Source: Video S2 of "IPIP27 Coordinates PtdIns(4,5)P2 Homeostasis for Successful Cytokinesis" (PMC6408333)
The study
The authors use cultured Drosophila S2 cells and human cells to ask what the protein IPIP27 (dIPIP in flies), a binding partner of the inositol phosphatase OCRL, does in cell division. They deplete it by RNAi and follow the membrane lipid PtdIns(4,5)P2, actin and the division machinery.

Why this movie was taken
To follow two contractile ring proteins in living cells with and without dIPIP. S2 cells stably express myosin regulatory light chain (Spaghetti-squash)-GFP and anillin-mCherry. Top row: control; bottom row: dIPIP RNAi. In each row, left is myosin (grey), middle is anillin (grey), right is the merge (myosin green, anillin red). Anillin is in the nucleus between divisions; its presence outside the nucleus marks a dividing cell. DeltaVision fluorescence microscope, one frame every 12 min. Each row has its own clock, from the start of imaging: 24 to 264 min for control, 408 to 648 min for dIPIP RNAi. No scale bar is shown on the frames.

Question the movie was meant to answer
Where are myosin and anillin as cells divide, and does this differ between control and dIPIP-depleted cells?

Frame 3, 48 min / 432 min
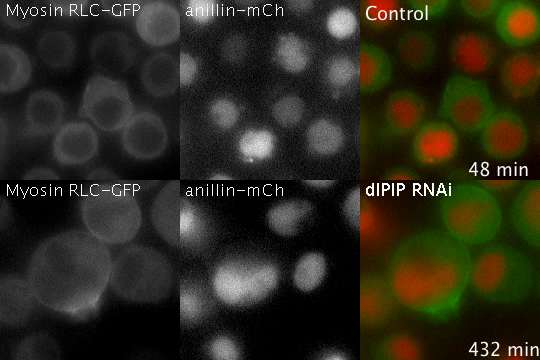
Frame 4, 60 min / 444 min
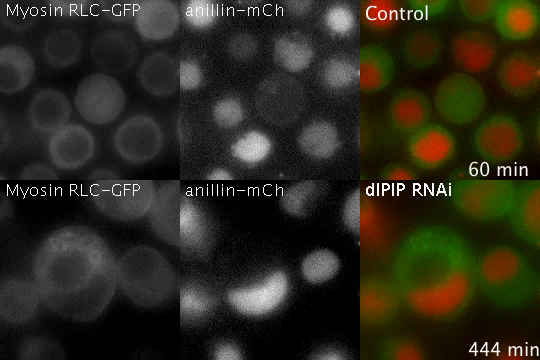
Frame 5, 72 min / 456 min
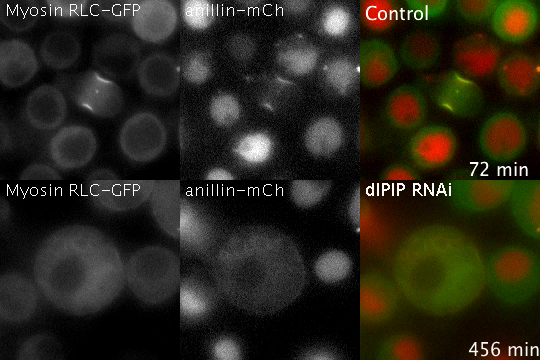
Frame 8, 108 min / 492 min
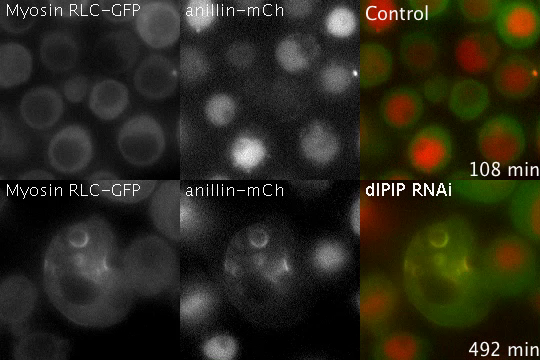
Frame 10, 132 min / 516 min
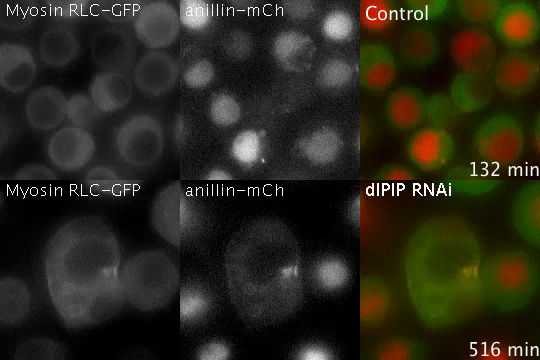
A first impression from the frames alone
Anillin gathers around small internal compartments before any cortical band, ahead of clear myosin recruitment. Frames: at 468-480 min the cell is round with no marked cortex. Anillin is already raised in one cytoplasmic half around small vesicle-like outlines, with myosin only slightly raised there. At 492 min both proteins coat one small compartment and two cortical sites. Knowledge: anillin binds PtdIns(4,5)P2, and loss of dOCRL puts this lipid on internal membranes in S2 cells. Inference: internal membranes may capture anillin as soon as it leaves the nucleus and act as a competing sink before the equator is specified. The order of arrival, not just the mislocalisation, is the unexplained part.

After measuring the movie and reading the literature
Anillin gathers near internal vesicles early in mitosis
In the one dIPIP-depleted cell filmed through division, anillin collects in a vesicle-rich region within 12 minutes of leaving the nucleus, but myosin had already marked those vesicles before mitosis and the one control cell in early mitosis also has a local anillin patch.

Cells lacking dIPIP keep PtdIns(4,5)P2 on internal vacuoles, and the source paper reports that myosin and anillin go there during division. The first reader proposed more: anillin arrives first, before a cortical band and ahead of myosin, with internal membranes as an early sink. Tests of that cause (lipid sensor, PH mutant, Rho1 depletion, inert marker, more cells) cannot be run here, and the one available check of absence in control went against specificity.

In 1 of 1 depleted dividing cell the early gathering is real. Anillin leaves the nucleus between 444 and 456 min and is raised in the vesicle-rich half in all three following frames: 1.27, 1.74 and 2.18 times the vesicle-free flank, against 0.82, 0.93 and 1.06 for myosin. This holds for three flanks and after haze subtraction. At lumens found in the myosin channel, anillin's rim exceeds its lumen more than at random positions. It gathers opposite the old nucleus, so it is not an undispersed pool.

The order is weaker than claimed. Myosin outlines the same vesicle field at 420 and 444 min, when anillin is still nuclear. Its bright structures over the flank run 1.30, 1.15, 0.96, 1.08, 1.28, 1.48 from 420 to 492 min, 432 not measured. So myosin is there first, fades at mitotic entry and returns. By 468 it is detectable at anillin-marked vesicles, leaving 456 as the one clean frame. A large soluble myosin pool could hide earlier recruitment, and weak cortical anillin is possible before 492 although there is no band.

Specificity is also uncertain. The 1 control cell caught in early mitosis has a one-sided anillin patch without myosin: contrast 1.33 raw and 2.22 after haze subtraction at its best orientation, myosin 0.81. That is one faint frame in a hazy field, but it means early clustering may be partly ordinary.

Normal timing explains much of the rest. Control myosin is diffuse at 60 min and equatorial at 72; S2 myosin needs Rok-dependent phosphorylation for the equator; PtdIns(4,5)P2 is internal before anaphase in the dividing depleted cell of Video S1. Lipid capture on release, then myosin on activation, is my preferred account at about 50%; the mechanism is inferred.

Figure 2F prints the 480- and 492-min frames without discussing sequence in the passages read. Similar capture is published in C. elegans and reviewed for dOCRL. What is left is a timing detail from one cell.

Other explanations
1. Ordinary early-mitotic clustering of anillin, not due to dIPIP loss. For: control cell at 60 min has a patch (peak 57 vs median 41, within-cell SD 4.2; myosin 65 vs 66; haze-subtracted contrast 2.22, myosin 0.81). Against: one frame, best orientation chosen, hazy; the depleted cell's patch lasts three frames and follows vesicles. 25%.
2. Capture by vesicle actin or Rho rather than lipid. For: the paper finds actin and Rho1 on these vacuoles. Against: myosin low at 456. Not separable here. 18%.
3. Optics (neighbour haze, thickness, excluded volume). For: strong haze at upper left. Against: low-haze arc still 1.2- to 2.3-fold after subtraction, myosin in the same pixels does not follow. 7%.
4. Detection limit: a large soluble myosin pool hides equal recruitment. Affects the order, not the enrichment; not excluded, so no separate share.

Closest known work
Nearest: PMC6408333 (opened), same cell, both proteins on vacuoles, same lipid cause; left as new is only the time sequence in one cell. PMC8523718 (opened, passages): C. elegans embryos with endosomal PtdIns(4,5)P2 recruit NMY-2, ANI-1 and actin to endosomes, with a cytokinesis defect on added OCRL-1/UNC-26 loss; same ectopic capture, different organism, no order in the passages read. PMC4278560 (opened, review): dOCRL loss puts PtdIns(4,5)P2, actin and cytokinesis machinery on enlarged endosomes; the primary dOCRL paper was not read. PMC1762308 (opened): S2 myosin needs RLC phosphorylation by Rok at the equator; no vesicles. PMC7575755 (opened, passages): anillin binds PIP2. PMC5230765 (opened, passages): regulated membrane association of human anillin. PMC2255393 (S2 anillin and Rho, from memory) could not be opened.

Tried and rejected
Automatic watershed outline merged the neighbour at 468 and 480; replaced by a fitted circle. Bottom-sector value at 480 failed because the vacuole mask filled it; redone with other flanks. Dark-blob detection alone was near noise; replaced by cross-channel detection with a random-position null, whose positive control is the visible 492-min ring (p = 0.005 and 0.002). Rejected as causes: leftover nuclear anillin, frame rescaling, saturation.

